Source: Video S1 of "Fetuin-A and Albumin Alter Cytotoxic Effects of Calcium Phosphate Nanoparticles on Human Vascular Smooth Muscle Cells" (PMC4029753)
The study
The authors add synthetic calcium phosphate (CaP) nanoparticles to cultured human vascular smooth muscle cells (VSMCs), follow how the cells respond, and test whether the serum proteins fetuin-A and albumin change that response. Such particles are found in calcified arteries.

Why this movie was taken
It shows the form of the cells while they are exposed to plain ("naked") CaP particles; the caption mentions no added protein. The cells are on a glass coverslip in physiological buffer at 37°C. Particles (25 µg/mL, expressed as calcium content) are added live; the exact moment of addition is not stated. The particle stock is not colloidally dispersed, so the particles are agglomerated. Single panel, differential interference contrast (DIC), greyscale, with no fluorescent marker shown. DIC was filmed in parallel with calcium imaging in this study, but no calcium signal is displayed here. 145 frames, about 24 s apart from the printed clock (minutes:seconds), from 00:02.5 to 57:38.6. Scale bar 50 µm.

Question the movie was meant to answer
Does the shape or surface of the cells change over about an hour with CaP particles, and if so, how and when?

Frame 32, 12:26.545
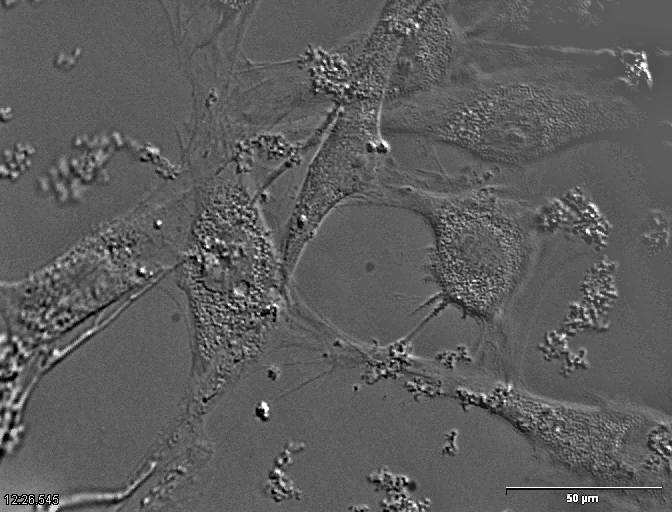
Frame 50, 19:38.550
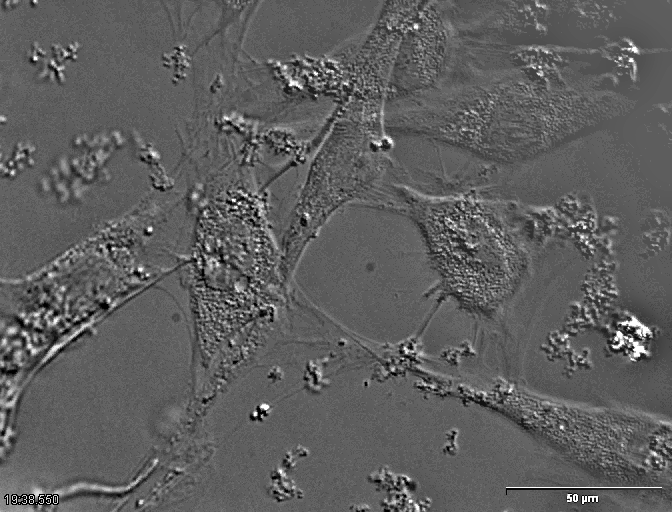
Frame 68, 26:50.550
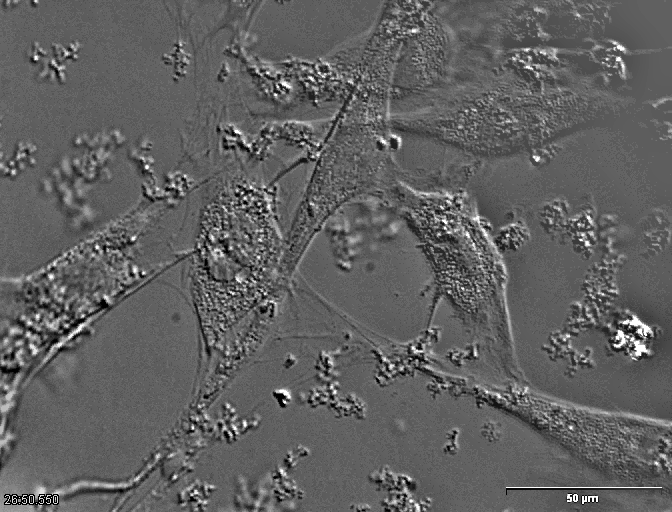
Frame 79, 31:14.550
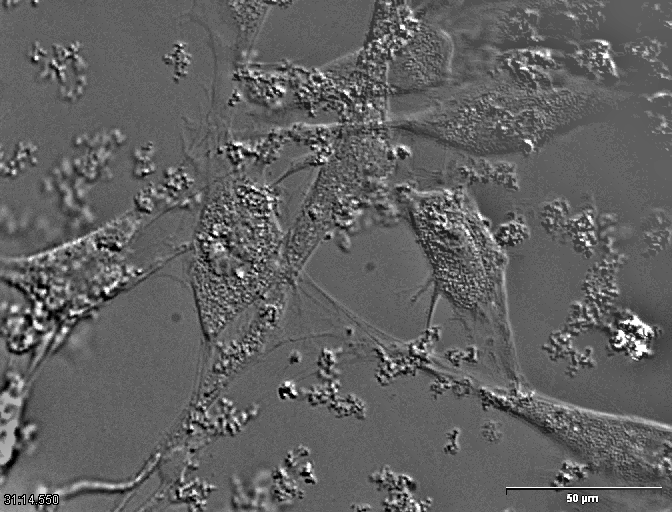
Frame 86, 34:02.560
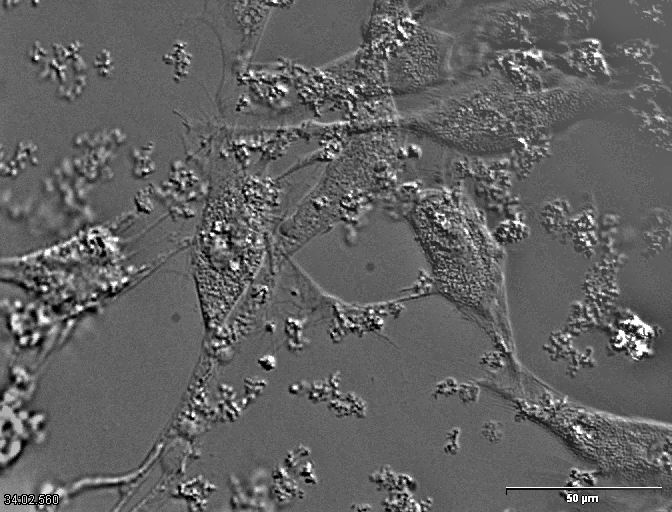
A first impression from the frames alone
Contraction starts cell by cell over about 25 minutes, but cell-body blebbing starts in most cells within about 5-6 minutes. Frames: the gap-side cell starts retracting at about 7 min, the far-left cell contracts strongly from about 28-30 min, and the upper-right cell slides at about 36 min. Body blebs nevertheless cluster: spindle-shaped cell by 34:02, gap-side and lower-right cells by 36:50, far-left and left cells by 39:38. One bulge on the left cell's process is earlier (27:38). Knowledge: blebs form when pressure separates membrane from cortex, so a cell that contracted first would be expected to bleb first. Inference: contraction and blebbing may have different triggers, the second one shared. Candidates are a common cumulative dose, a released signal such as ATP, junctional coupling, or tension released after the link tore at 33:14-33:38. This is one field, and the cells are physically connected.

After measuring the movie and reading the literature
Bulges follow each muscle cell's strongest pull
When clumps of calcium phosphate settle on cultured artery muscle cells, the cell surface bulges out about 2 to 3 minutes after a cell's strongest movement in 5 of 6 cells (in the sixth, after its strongest movement up to then), so one field gives no good reason to think that bulging has a separate shared trigger.

The cause of these events cannot be tested in this movie: there is no calcium signal, no isolated cell and no second field. What can be tested is whether blebs are more synchronised than contraction, as the first reader proposed in suggesting a separate shared trigger.

The events are real. The field does not drift, and several blebs show smooth growth in kymographs. Five of six cells begin body blebs between 34:02 and 38:50, as stated. The sixth, the upper-right cell, was counted among the contracting cells but not among the blebbing ones; it blebs at about 45:38. With it, blebs span 11.6 minutes.

The result for contraction depends on the definition. First movements are indeed more scattered than blebs (SD 5.9 and 3.9 minutes), although the gap-side cell's 7-minute start is slow drift that began before particles arrived. But many movements lead to no bleb: only 11 of 32 bouts are followed by the first bleb within 5.2 minutes. Taking each cell's strongest movement up to its bleb, the spread equals that of the blebs (SD 3.6 minutes), and the bleb follows after 1.6 to 3.2 minutes in 6 of 6 cells. Two extra regions give about 5 minutes. Shuffled bleb times rarely give delays this uniform (p = 0.006; 0.012 with the extra regions), and this survives moving the boxes and errors in bleb time.

Several results weaken this. The mean delay is not unusual (p = 0.13). Without knowing bleb time, the strongest movement precedes the bleb in 5 of 6 cells, 6 of 8 regions. Two linked pairs peak in the same frame, one pair moving apart as if a link snapped, so some peaks may be recoil; counting one cell per pair gives p = 0.04 or 0.08. The rule was chosen after looking.

So a separate bleb trigger is not supported, though not excluded. A single terminal sequence, perhaps tightened by coupling, accounts for the same times. The source paper already states that cells retract and then bleb, and that calcium oscillations end in a surge just before death at about 31 minutes after particles. Particles are first seen at 5:14, so the timing fits roughly. Its electron micrographs show focal damage at 10 minutes and rupture at 60, and cells with albumin show spikes without a sustained surge. Matching the strongest movement to that surge is my inference. In heart muscle cells the order calcium rise, hypercontracture, membrane failure is published. What is left as new is a delay of about 2 to 3 minutes in six cells of one field.

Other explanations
1. Separate shared trigger for blebbing (first reader): about 12%. For: 5 of 6 cells bleb within 4.8 min; if death times are normal with the paper's scatter (SD about 7.3 min from its s.e.m.), any five of six this close has chance about 0.04; first movements are more spread than blebs. Against: the strongest movements of those five cells are equally close (5.2 min), and the one late-blebbing cell also has a late strongest movement.
2. Coupling of the whole terminal sequence between neighbours (snapped link, junction, ATP): about 20%; compatible with the best explanation. For: 2 of 2 linked pairs peak in the same frame, gap-side and lower-right moving apart (-4,-8 and +11,+6 px, frame 89), left and far-left at frame 92; later bouts near frames 103, 107 and 119 recur in several cells. Against: spindle and top-strip peaks (31.2, 29.6 min) precede the tear at 33:14-33:38; upper-right and mid-top blebs come 12 min after it. Recoil could also create a peak in a cell that did not contract.
3. Particle load alone sets the timing: about 5%; load per cell was not measured.
4. Imaging artefact: about 2%; not supported by a check and direct viewing.

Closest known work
Nearest: PMC4029753 (source, opened). Same cells and particles; states retraction then blebs, and calcium surge then death. Left as new: only the per-cell delay of about 2-3 min in six cells of one field.
PMC13705572 (opened in passages): heart muscle cells given a venom enzyme show a lag, calcium fluctuations, sharp calcium rise, hypercontracture, then membrane disruption, with more than two-fold spread between cells. Same order; different cell and agent, no bleb timing in the passages read.
PMC3758302 (opened in passages): neurons under excitotoxic agonists stiffen, attributed partly to calcium-driven contractility, then soften within minutes, read as bleb damage. Similar idea, measured by force.
PMC4496347 (search abstract only): bystander death with a calcium wave through gap junctions; relevant to the coupling rival.

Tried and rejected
Whole-cell frame differencing: confounded by arriving particles; replaced by median optical flow. First-onset rule: supports the first reader's contrast (SD 5.9 against 3.9 min) but depends on threshold and counts movements with no bleb. Global maximum without bleb knowledge: fails for spindle and top strip. Counting all bouts: only 11 of 32 precede the first bleb, so a strong movement alone does not predict a bleb. Linked pairs as one unit: p = 0.04 and 0.08, the smallest possible being 0.04. Automatic texture edge of the gap-side cell was unreliable. Background regions also show flow peaks when particles drift in, so small peaks were not interpreted. Searches for a closer vascular match found none.

